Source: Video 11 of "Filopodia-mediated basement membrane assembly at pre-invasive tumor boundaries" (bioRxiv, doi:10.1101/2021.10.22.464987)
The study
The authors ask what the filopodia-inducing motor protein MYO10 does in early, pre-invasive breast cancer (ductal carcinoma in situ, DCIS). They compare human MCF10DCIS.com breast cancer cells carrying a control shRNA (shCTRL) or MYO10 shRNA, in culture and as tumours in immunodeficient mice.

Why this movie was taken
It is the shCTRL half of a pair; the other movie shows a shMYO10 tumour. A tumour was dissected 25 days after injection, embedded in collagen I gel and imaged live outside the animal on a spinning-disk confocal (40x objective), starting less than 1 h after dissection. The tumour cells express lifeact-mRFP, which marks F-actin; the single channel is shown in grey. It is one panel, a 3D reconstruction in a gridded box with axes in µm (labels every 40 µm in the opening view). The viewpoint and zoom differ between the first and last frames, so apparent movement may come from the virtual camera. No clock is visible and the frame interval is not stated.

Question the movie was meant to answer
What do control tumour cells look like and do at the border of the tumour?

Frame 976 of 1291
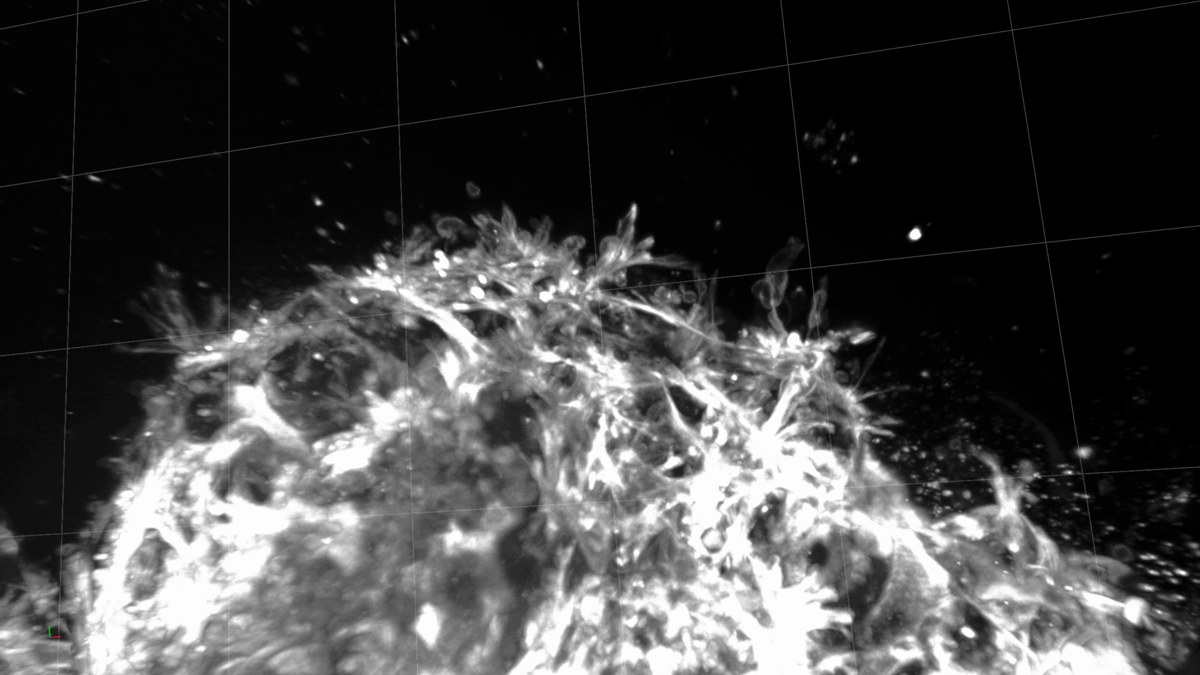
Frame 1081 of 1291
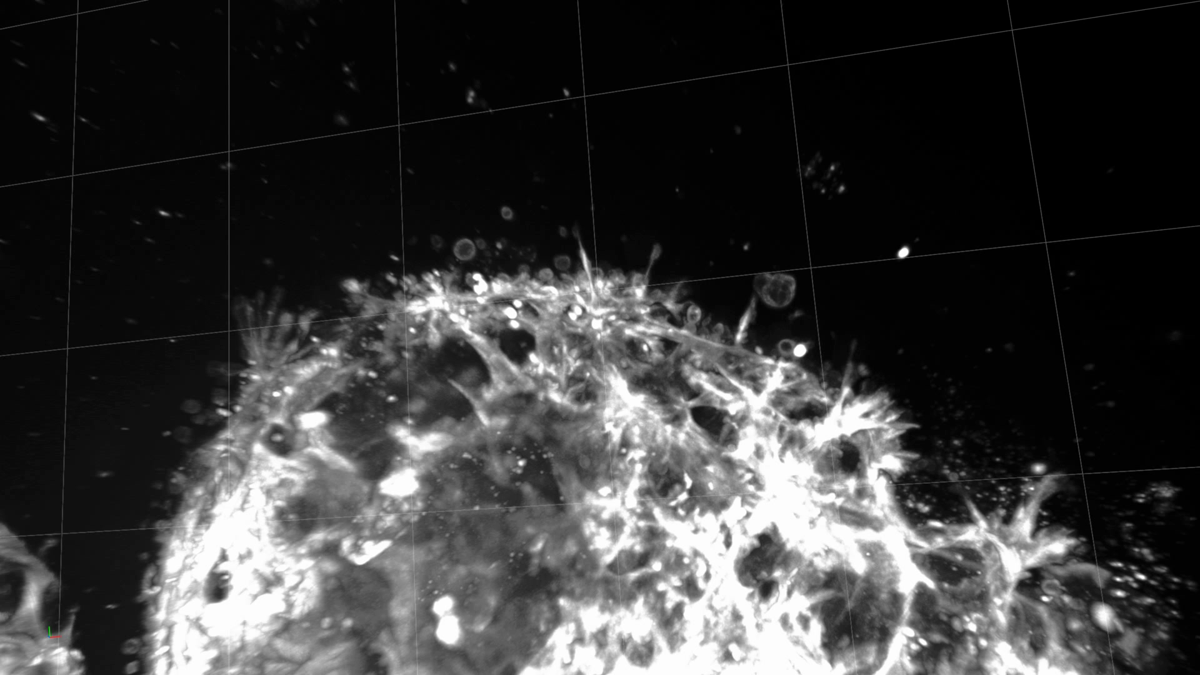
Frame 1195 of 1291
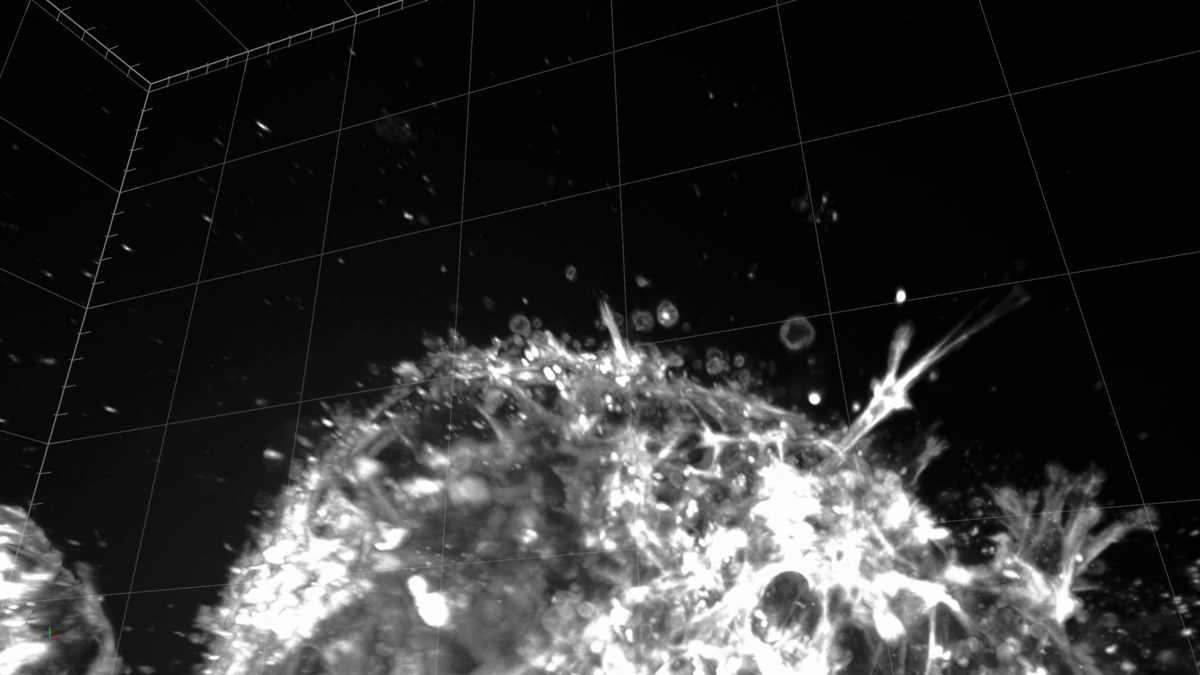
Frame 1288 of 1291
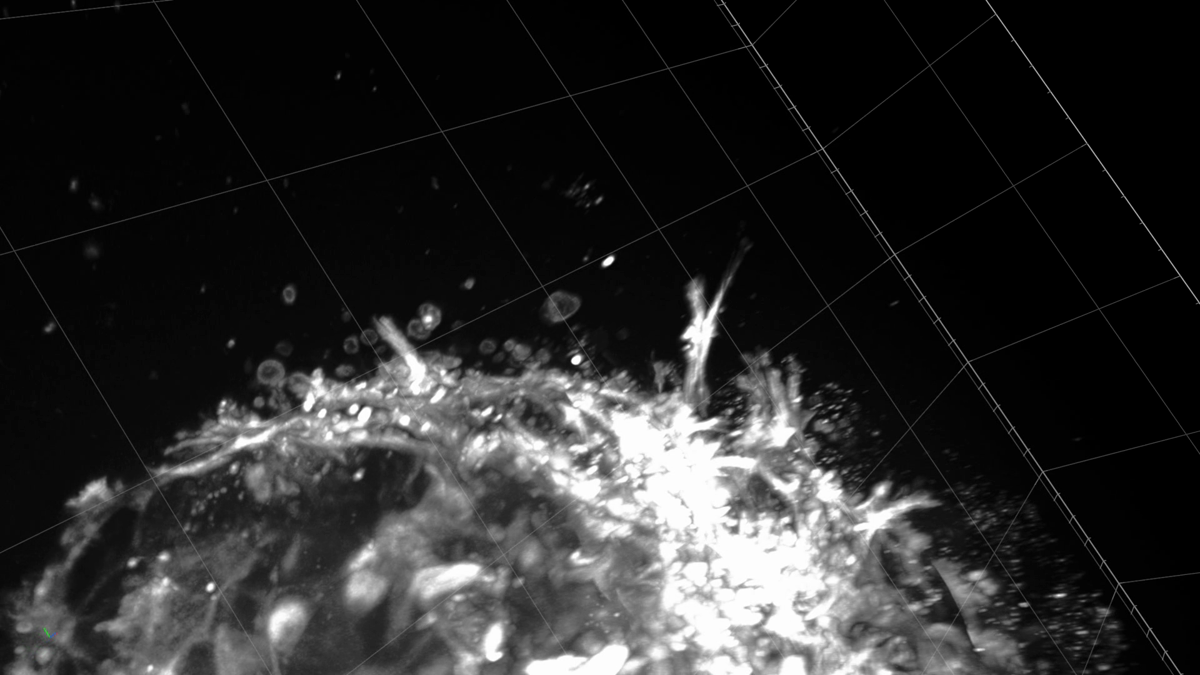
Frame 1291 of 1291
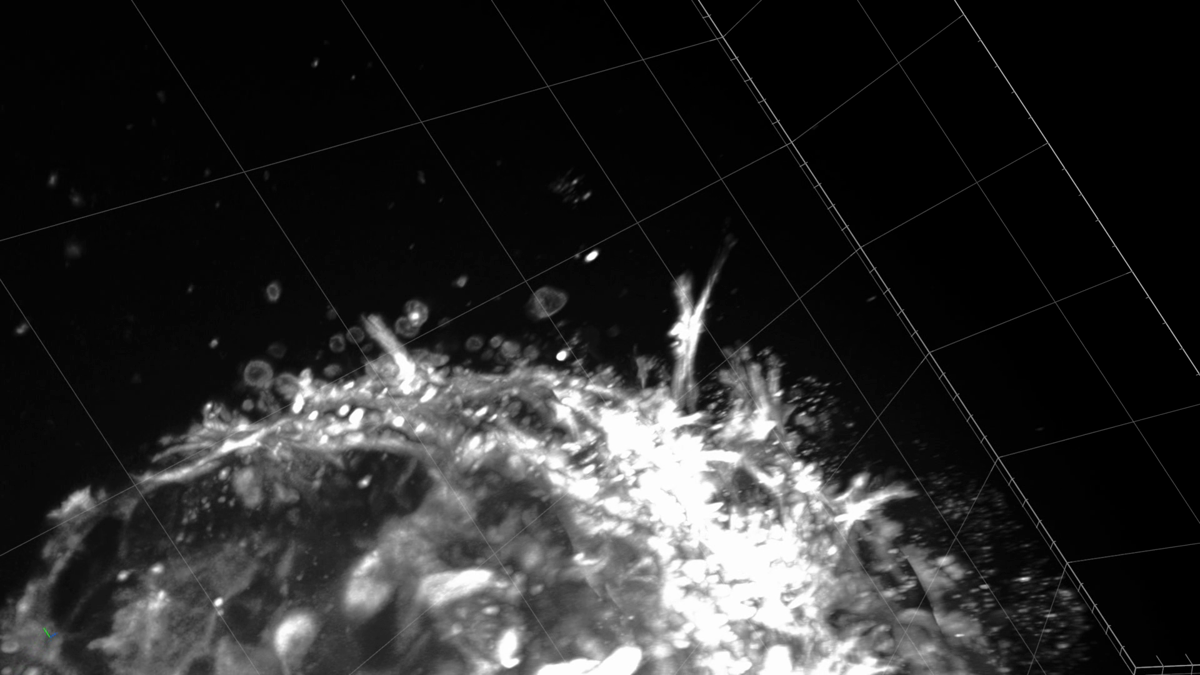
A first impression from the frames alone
The large process has a mid-way actin node that slips back while its distal prongs stay out. Seen: a process extends in steps, splays, then shows a bright node on a stalk with thin prongs beyond it. The node moves toward the mass while the tips remain far out. A normal filopodium has no such node. Inference: the node may be a small cell body or cytoplasmic pocket being pulled along an anchored tether, or a contractile knot loading adhered tips. It is attached, so it could be an aborted or early escape.

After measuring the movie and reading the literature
A tumour protrusion retracts, leaving thin threads behind
In one control tumour, one large actin-rich finger grew out and then, in the last recorded step, its thick branched middle moved back about 8 µm while two or three thin threads still reached roughly the old tip position, which looks like ordinary retraction fibres although attachment was not tested.

Control tumour cells at the border of this dissected DCIS-like tumour put out thick, branched, actin-rich processes, which the authors report and count. One of them was said to carry a bright node that slips back while its tips stay out.

First the limits: this is one process, one interval and one tumour. Adhesion, matrix movement, nuclear content and the later fate of the threads cannot be tested here.

The event itself is there. The movie holds 26 volumes shown twice. The process grows over six of them (frames 1096-1162), with one brief shortening on the way. The node slips back only between 1159 and 1171; later motion is the virtual camera turning a frozen volume.

Along the process the node lay at 100, 125 and 137 px in successive volumes, then at 79 px: outward with growth, then back about 7-9 µm by the 40-µm grid, well above the 1-5 px movement of specks. The first showing, the same data from another viewpoint, agrees. The wide distal fan was replaced by two or three dim threads ending within about 10-20 px of the old tip, and distal signal fell 83%. An automatic threshold missed these threads, so they rest on brightened images. The side branch travelled back with the node. Rotation keeps the node as the meeting point of the arms, against an overlap of two bundles.

The simplest reading is a branched protrusion that withdrew its thick part and left retraction fibres; the node is its branch hub. It existed before the withdrawal and had moved outward, which argues against a body newly dragged along a tether. It is 4-5 µm wide with holes of 1.5-2 µm, small for a nucleated cell body. A contractile knot is possible: one bead moved tumourward before the retraction and slightly back after it. But it had been drifting inward already, its depth differs, and other specks moved inward in the same step. Rapid regrowth of new threads within the interval is unlikely but not excluded. Escape is unsupported and traction is untested.

Fig 7E shows a different process of the same tumour growing and shortening, with puncta ahead of it at 70 min. I found no mention of retraction or retained tips in the text searched. No full repeat was found in four other movies, viewed as samples; the shMYO10 tumour shows no comparable process. Tethered retraction fibres are known (PMC5674152), as are branched 3D protrusions (PMC5893312) and probing or pulling acinar protrusions (PMC8394122, PMC8070162). What remains is one example of a known behaviour in a less-seen setting.

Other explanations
1) Contractile actomyosin knot loading adhered tips: about 0.12, overlaps with the best reading. A saturated bead moved about -4.8 and -5.0 px in x (tumourward) in the two steps before retraction, against about -0.7 to -1.5 for specks A and B, and +0.9 px in the last step while A and B moved about -0.5 px. Against: the bead had moved inward in nearly all earlier steps, its depth differs, and specks D and E moved -3.7 and -4.4 px in the last step, so specks disagree. Traction not shown.
2) Small cell body pulled back (aborted escape): about 0.08. Hub and holes are small for an epithelial nucleus (inference); a cytoplasmic pocket without nucleus is not excluded and merges with the best reading.
3) The old tips collapsed and the threads are new thin protrusions made within the interval: about 0.05; cannot be excluded at this sampling, but same direction and end position argue against it.
4) Overlap of separate bundles: about 0.02; rotation and second view argue against it.
5) Camera, drift or splice artefact: about 0.03; fixed camera and specks argue against it, though all motion after 1171 is camera.

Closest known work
Nearest: PMC5674152 (opened, passages): retraction fibres need a tethering point on the substrate and remain as cells leave, with integrin spots holding migrasomes. Same: thin threads left towards a fixed site as the thick part withdraws. Differs: trailing edge of single cells on coated substrate; here a protrusion from a tumour in gel. Left as new: only the setting, in one example.
PMC5893312 (opened, passages): branched dendritic protrusions of cancer cells in 3D matrix with actin rim and microtubule core. Same: branched thick protrusion. Differs: no retained-tip event in passages read.
PMC8394122 (opened, passages): MCF10A acini form actin microspikes through basement membrane; retraction of short lateral protrusions noted. Differs: shorter, stiff substrates.
PMC8070162 (opened, passages): MCF10A acinar protrusions push and pull the substrate in an oscillating way. Differs: force maps, no retraction fibres.
PMC6863396 (not opened, abstract only): rear retraction in 3D matrix through RhoA-ROCK.

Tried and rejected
Block matching of specks around the tips: only 3-4 windows per interval passed, mostly on the process itself; no displacement map. Greedy peak tracking jumped between specks; replaced by centroid tracking of isolated specks, which disagree with each other in the last step. Template tracks of branch and thread tip lost their targets during rotation (min scores 0.72, 0.52; the bead track was also lost), so only the node track (min 0.99) and eye inspection are used. The tip threshold missed the dim threads in 1171. Fig 7E was not matched to video time.

